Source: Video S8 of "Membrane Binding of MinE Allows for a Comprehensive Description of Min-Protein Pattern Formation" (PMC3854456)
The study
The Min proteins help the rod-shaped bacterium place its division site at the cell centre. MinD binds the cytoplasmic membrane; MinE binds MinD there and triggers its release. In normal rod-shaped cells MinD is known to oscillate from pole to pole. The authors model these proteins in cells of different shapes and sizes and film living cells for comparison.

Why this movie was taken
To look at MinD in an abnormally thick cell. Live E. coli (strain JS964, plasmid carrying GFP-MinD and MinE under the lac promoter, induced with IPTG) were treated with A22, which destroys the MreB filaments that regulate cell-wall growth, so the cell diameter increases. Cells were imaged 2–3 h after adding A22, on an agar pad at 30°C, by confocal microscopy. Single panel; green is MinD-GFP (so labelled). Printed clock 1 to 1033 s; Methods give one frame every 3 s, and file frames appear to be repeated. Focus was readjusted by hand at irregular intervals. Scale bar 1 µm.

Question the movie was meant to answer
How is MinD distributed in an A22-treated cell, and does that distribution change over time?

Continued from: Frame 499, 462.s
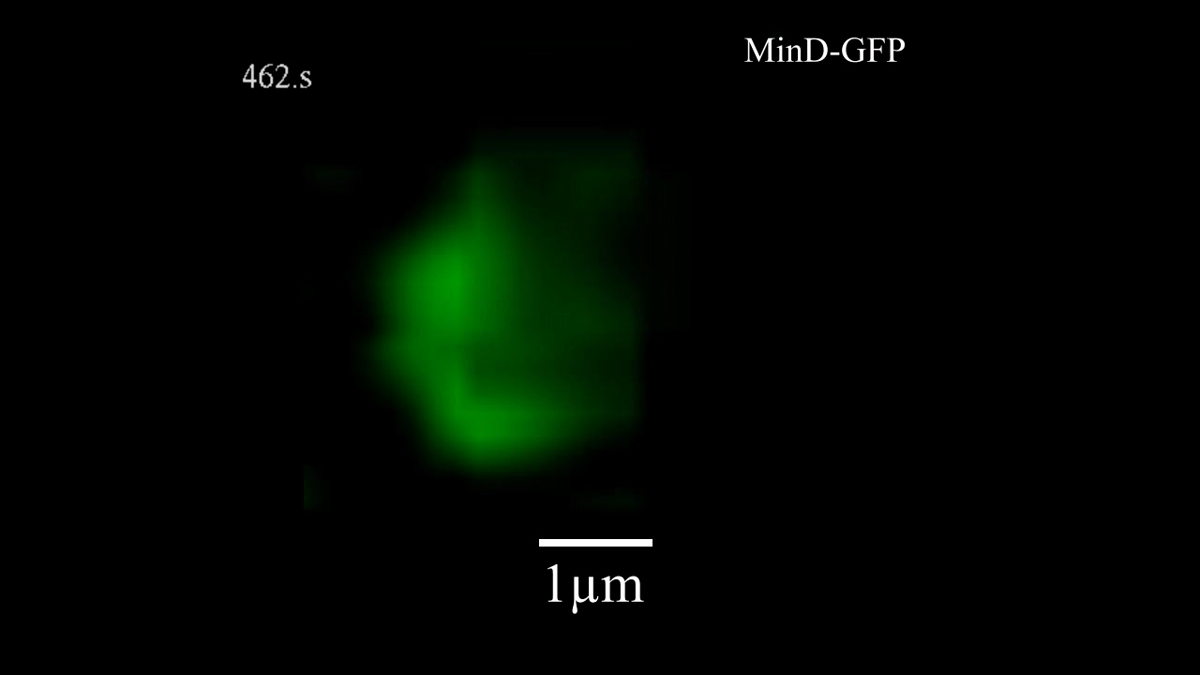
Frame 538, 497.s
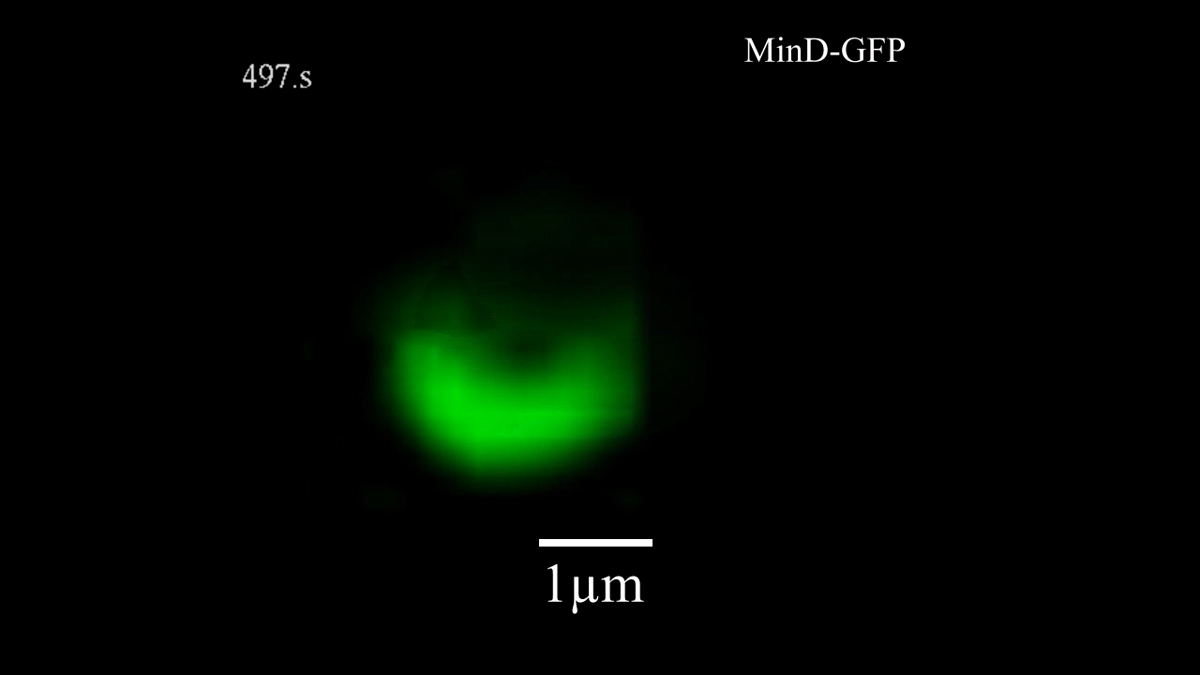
MinD has settled into a full cap at the opposite end, after a fast build-up and then a slow phase. By 464 s the arc had already extended around that end into a weaker lobe on the other flank, forming a lopsided cup, and by 468-475 s it had brightened into a full cup, which has kept its place since. MinD therefore reached the flank that was nearly empty at 462 s within about one acquisition interval, probably by cooperative binding from the cytoplasm onto membrane adjoining the arc. The lobe looks like a separate blocky patch at 468 s, but it was continuous with the arc just before, so that gap is probably compression rather than a second, isolated site.

After 475 s the favoured-flank arm shortened, mostly early and again by 497 s, while the cup stayed bright. Probably rebinding has used up much of the free MinD, as the dark interior suggests, and MinE is trimming that trailing arm. Refocusing could sharpen the cup, but would less readily shorten one arm.

Cap formation here near 80, 300 and 470 s supports a rough three-minute cycle. The present pause again fits stepwise switching better than steady rotation.

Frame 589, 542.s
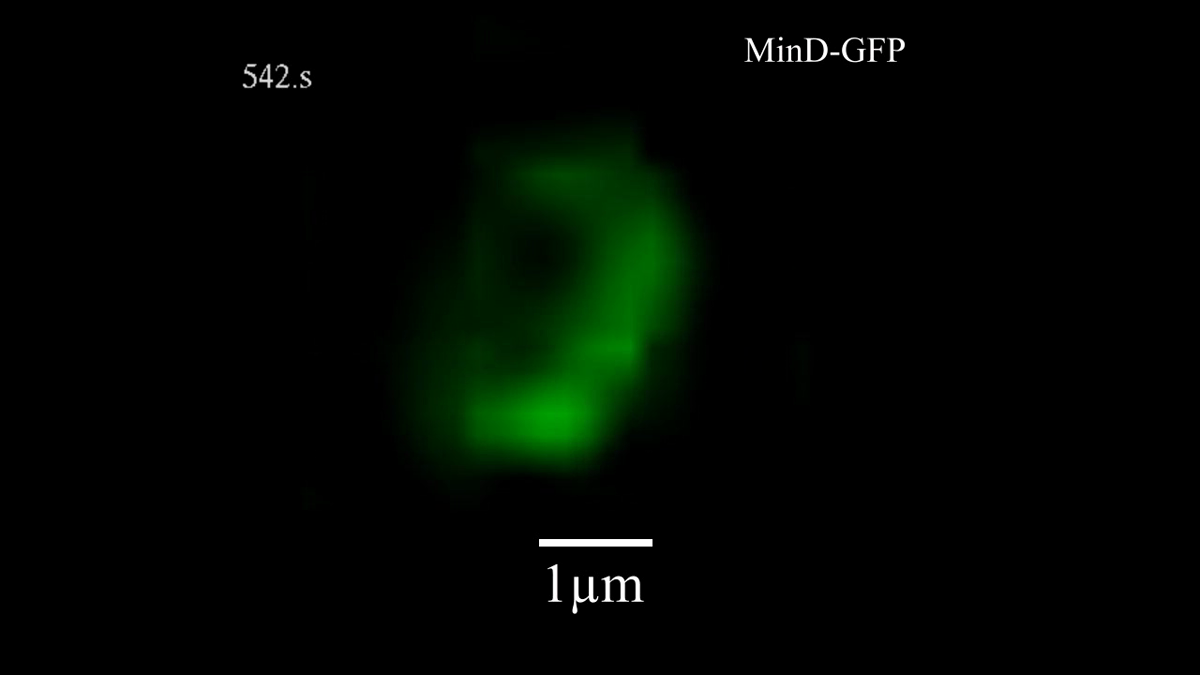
MinD is leaving the opposite end along the flank away from the favoured one, continuing the sense of travel seen since about 255 s. The cup held until about 519 s. The favoured-flank arm was long again at 506 s, so its trimming by 497 s was not yet a steady retreat. By 528 s that arm was shortening while weak MinD extended up the other flank. The cup then dimmed quickly, and by 542 s MinD forms a faint band up that flank and over the original end, with a bright remnant still at the opposite end.

Probably MinE now outpaces rebinding in the cup, and released MinD is seeding membrane ahead, where MinE is sparse. The overall dimming fits more MinD in the cytoplasm; refocusing could contribute, but would not readily build the new band.

MinD used this flank near 374 s, about 170 s ago, so a second circuit is nearly complete. This favours circulation in steps, with pauses at the ends, over simple end-to-end switching.

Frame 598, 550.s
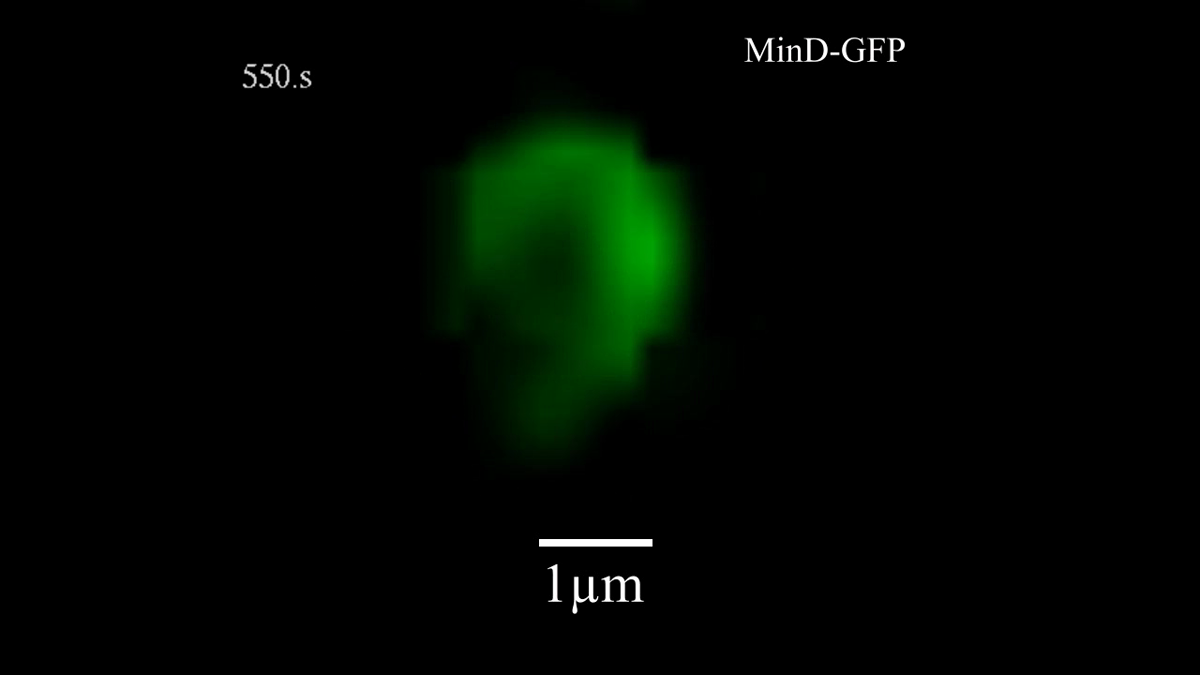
MinD has given up the opposite end and is rebuilding over the original end, in a fast handover that resembles the reverse crossing at 460-462 s. By 544 s the bright remnant had lost much of its signal, while haze filled the previously dark interior and MinD strengthened over the original end. By 548 s the remnant was only a dim tail, and MinD had brightened along the far flank and spread over the end to the favoured-side shoulder. The pattern then held to 550 s.

The haze rose as the remnant fell, and partly cleared as the new zone brightened, which fits MinD passing through the cytoplasm and rebinding. Out-of-focus membrane could also give haze, but would not easily explain this order. Probably MinE cleared the last of the old cup while cooperative binding enlarged the seed already on the flank.

The peak is still on the flank, much as around 381-385 s, so the second circuit repeats the first after roughly 165 s. The cap is not yet centred on the end.

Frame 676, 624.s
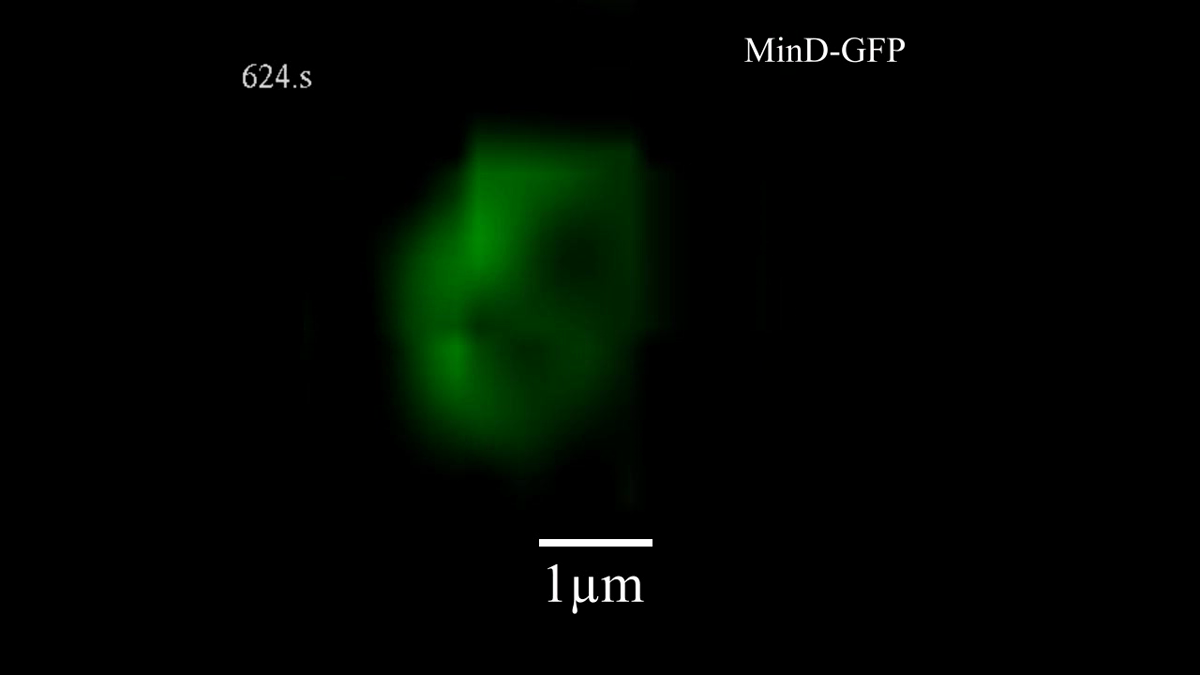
MinD rebuilt its cap over the original end, held it briefly, and is now leaving along the favoured flank, so the circulation has begun a third circuit in the same sense. By 563 s MinD brightened sharply over the end while keeping a long arm on the arrival flank. That arm had shortened by 576-587 s, and the cap became centred and stayed bright through 598 s. By 611 s an arm was growing down the favoured flank while the centre still held. Within the next 13 s the cap collapsed into a dim arc reaching the opposite end.

Probably MinE trimmed the arrival side first, then overtook rebinding across the cap, while released MinD rebound ahead. The overall dimming again fits release into the cytoplasm, though refocusing could contribute.

Departures near 276, 457 and 624 s are about 180 and 170 s apart, so the cycle is fairly regular. The repeated pauses at the same ends suggest that the modest long axis still guides MinD, even as it circles. No cap has formed at the opposite end yet.

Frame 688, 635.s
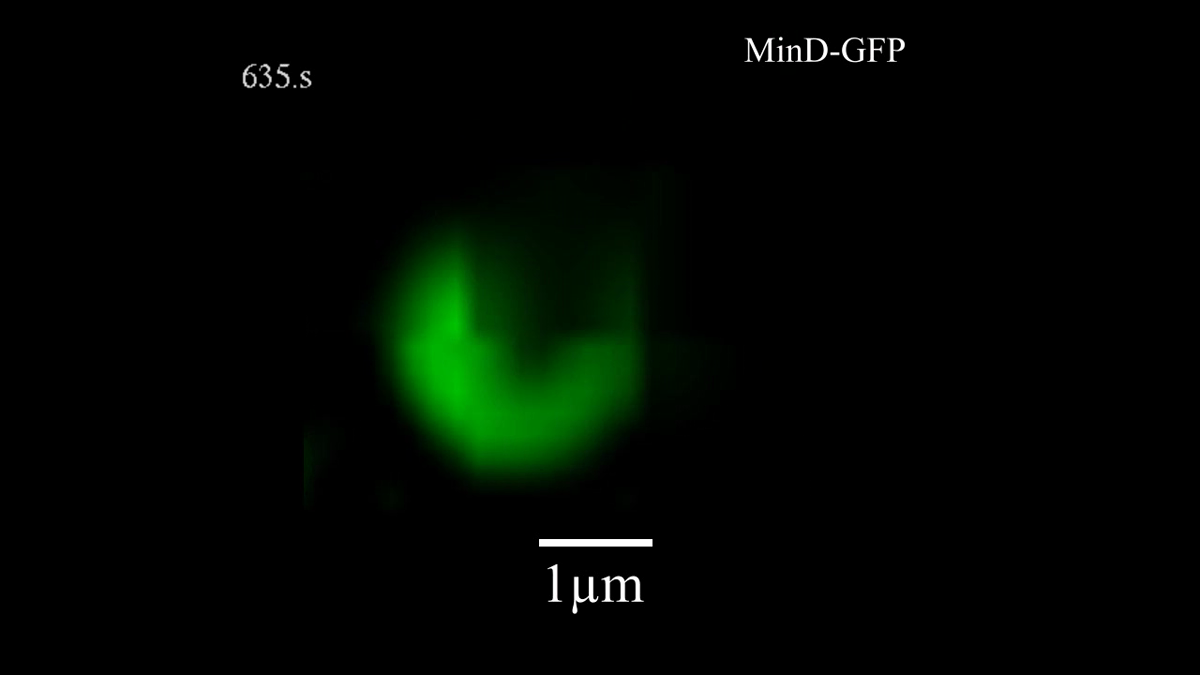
MinD has completed its crossing to the opposite end, building a lopsided cup there in about 10 s. By 627 s the original end had lost most of its remaining MinD, an arc ran along the favoured flank, and a separate weak patch had appeared on the other flank. By 631 s the arc had brightened and MinD bridged the two zones. By 635 s they form a continuous cup, still strongest on the favoured flank, while the interior haze has cleared.

At 464-468 s the same flank also filled within a few seconds, but there as a lobe joined to the arc. Here a shallow gap of weaker signal lies between arc and patch, so the patch may be a second site of rebinding, fed from the cytoplasm where MinE is sparse, with cooperative binding then closing the gap; compression could exaggerate the gap. The brightening rim and darkening interior fit recapture of cytoplasmic MinD, although refocusing could contribute to both.

This cup comes about 165 s after its counterpart, keeping the rhythm regular. Because both flanks fill, each step combines end-to-end switching with a bias that carries MinD around the cell.

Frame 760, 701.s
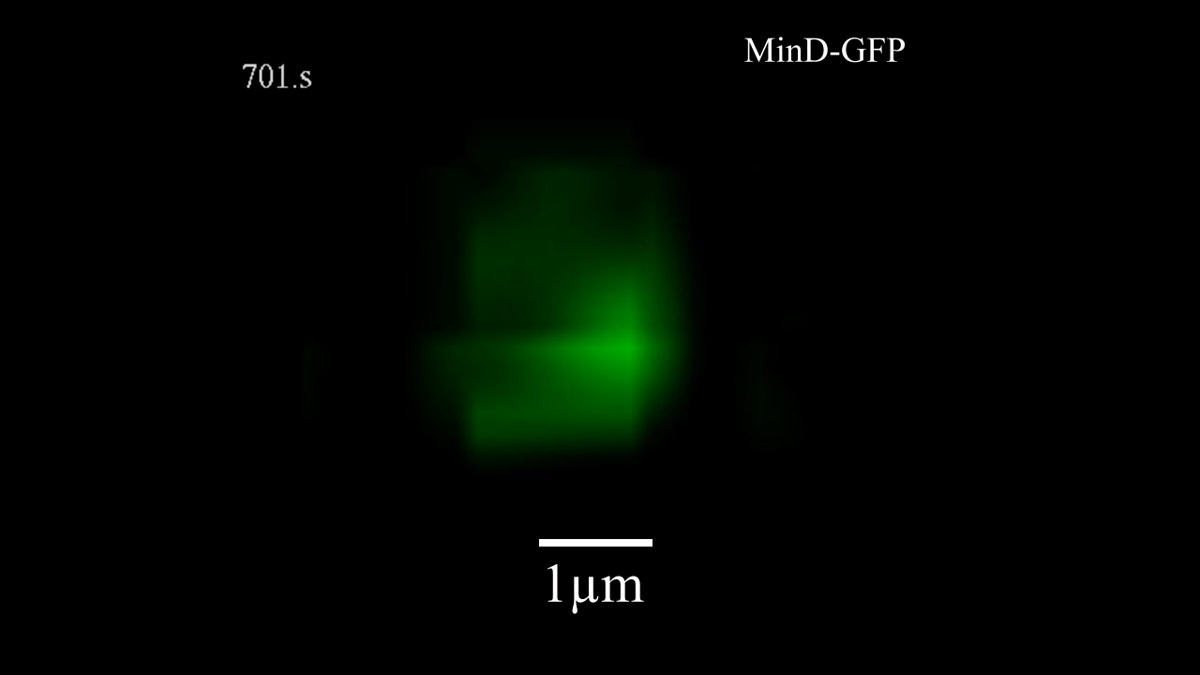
MinD has slid around the opposite end onto the flank away from the favoured one and is now letting go of the membrane, starting the return leg of its third circuit. The cup brightened by 646 s, then its favoured-flank arm shortened steadily while the other arm strengthened. By 679-691 s the brightest MinD had shifted from the favoured-flank side to the other flank. Within the next 10 s the cup dimmed abruptly, leaving a patch midway along that flank and haze reaching toward the original end.

Probably MinE trimmed the older, trailing arm while freed MinD rebound on the newer one, until release outran rebinding. The late haze fits MinD entering the cytoplasm, though refocusing could contribute.

I called these stays pauses, but here the zone kept moving slowly around the end, so this is better read as slow circulation punctuated by fast crossings. Departures from this end near 542 and 701 s are about 160 s apart, matching the earlier rhythm. No cap has yet formed at the original end.

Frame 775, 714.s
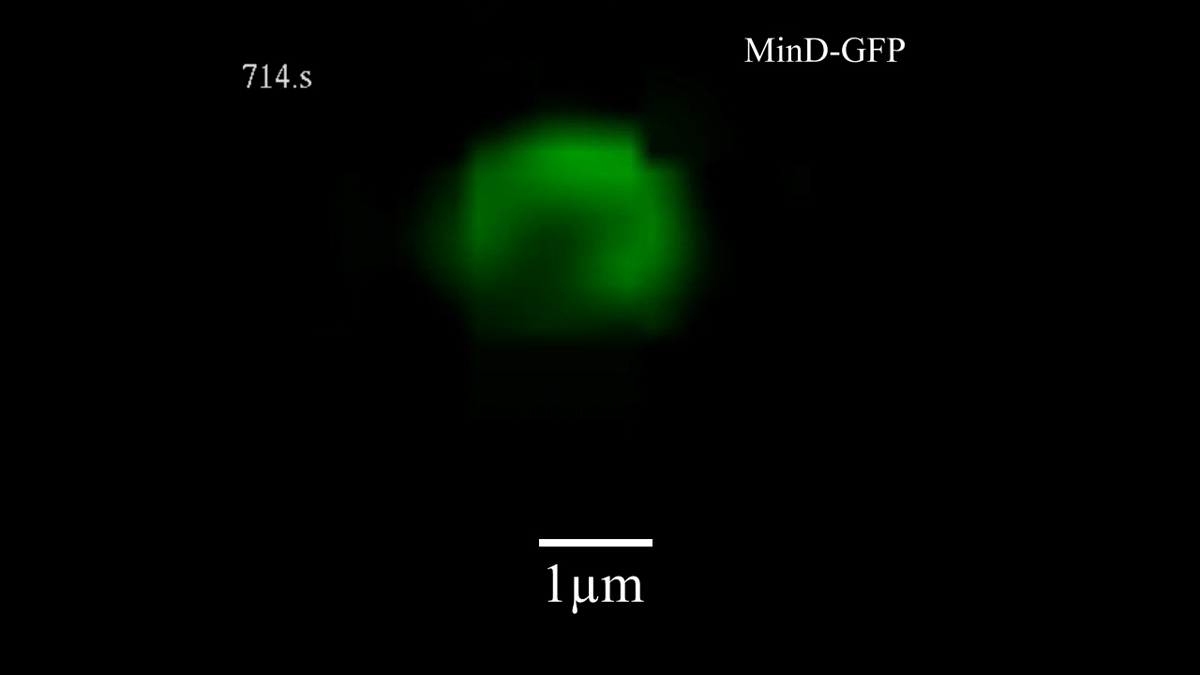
MinD has crossed back to the original end, passing through a dispersed state before it rebuilt a cap there. The flank patch seen at 701 s was lost by 703 s, leaving weak MinD at both ends. By 707 s haze spread almost evenly through the cell. At 709 s MinD reappeared as separate patches on the original end and both flanks, strongest on the end and the far flank. These joined by 712 s as the opposite end cleared, and the cap held to 714 s with its longer arm on the far flank.

Probably MinE-driven release briefly outran rebinding, then MinD bound cooperatively at several MinE-poor sites. Refocusing could explain some of the dimming and haze, and compression the patches' sharp outlines, but neither would readily move MinD between ends.

The return came about 165 s after the last one, so the rhythm holds. The peak is already on the end rather than the flank as at 550 s, so this crossing was more of a release and rebuild than a zone moving along the edge. Even so, MinD left from the far flank and rebound with its stronger arm there, so the sense of travel kept since about 255 s holds.

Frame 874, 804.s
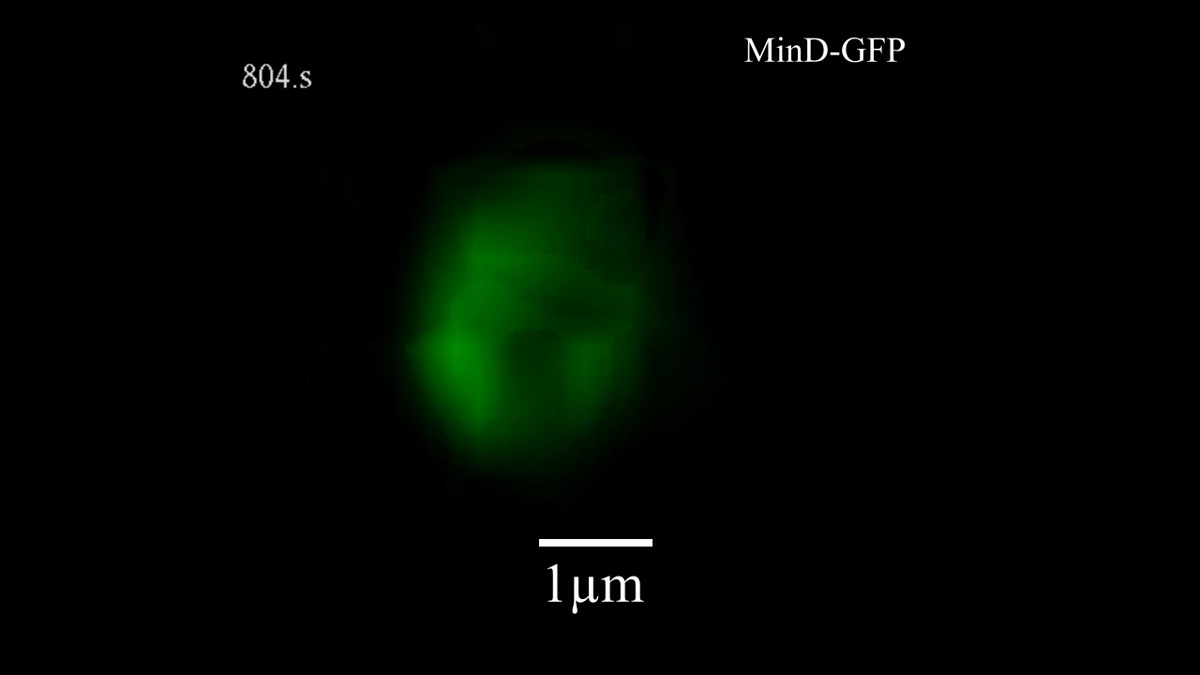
MinD has left the original end by the favoured flank again and is starting to settle at the opposite end. The cap brightened and pulled in its flank arms by 729-746 s, so the far-flank arm of 714 s did not last, and it stayed centred and bright to about 775 s. By then an arm was growing down the favoured flank, and by 790 s the cap was clearly tilted that way, with the far side weaker and faint MinD in the opposite half. Within the next 14 s it collapsed through a dispersed state with weak MinD in both halves, leaving MinD brightest low on the favoured flank, a weaker separate patch across from it, and haze between.

Probably MinE gained on the far shoulder first, then outran rebinding across the cap, as cytoplasmic MinD seeded the MinE-poor end at two sites, much as near 627 s. Refocusing could add to the haze, but would not tilt the cap first.

This departure comes about 175-180 s after the last, so the rhythm holds. The same flank was chosen after a nearly symmetric cap, so the sideways bias persists within an end-to-end switch.

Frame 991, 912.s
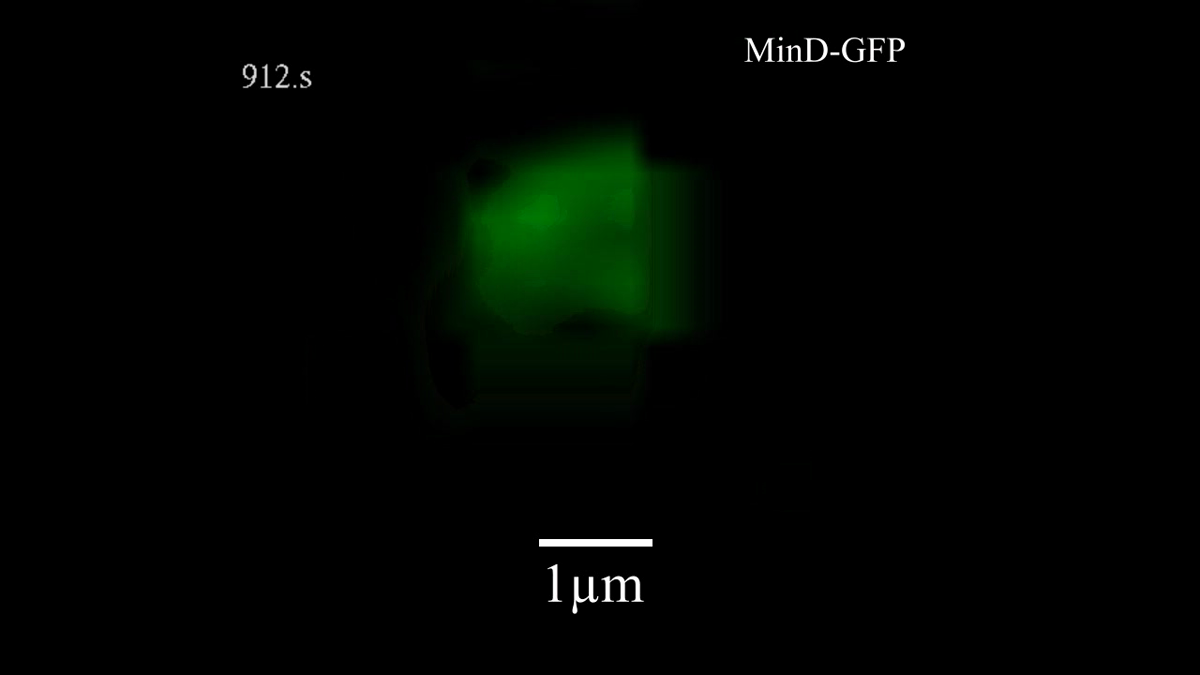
MinD stayed at the opposite end for well over a minute, then returned to the original end through a dispersed state, without clearly keeping the sense of travel it had held since about 255 s. By 823 s it had formed a cup, which brightened through 841-860 s. The cup's far-flank arm then weakened by 877 s, while the favoured-flank arm persisted. By 894 s MinD had dimmed into an arc along that flank, with haze reaching the original end. By 905 s haze filled the original half, with a last remnant on the favoured flank, and at 907 s weak patches stood on both sides of the original half. By 912 s the opposite half is nearly empty and a broad, diffuse zone fills the original half.

Probably MinE gained ground first on the far-flank arm this time, whereas before the two previous returns the cup had shifted toward the far flank. MinD then rebound on both sides at once, so no single route can be assigned. The diffuse signal may be cytoplasmic MinD still being recaptured, or membrane out of focus; the in-plane signal fell by about a fifth just before 912 s, which refocusing could explain.

The return came up to 200 s after the last, instead of about 165 s. The sideways bias that had lasted through seven crossings is therefore not fixed, although the switch between the same two ends recurs.

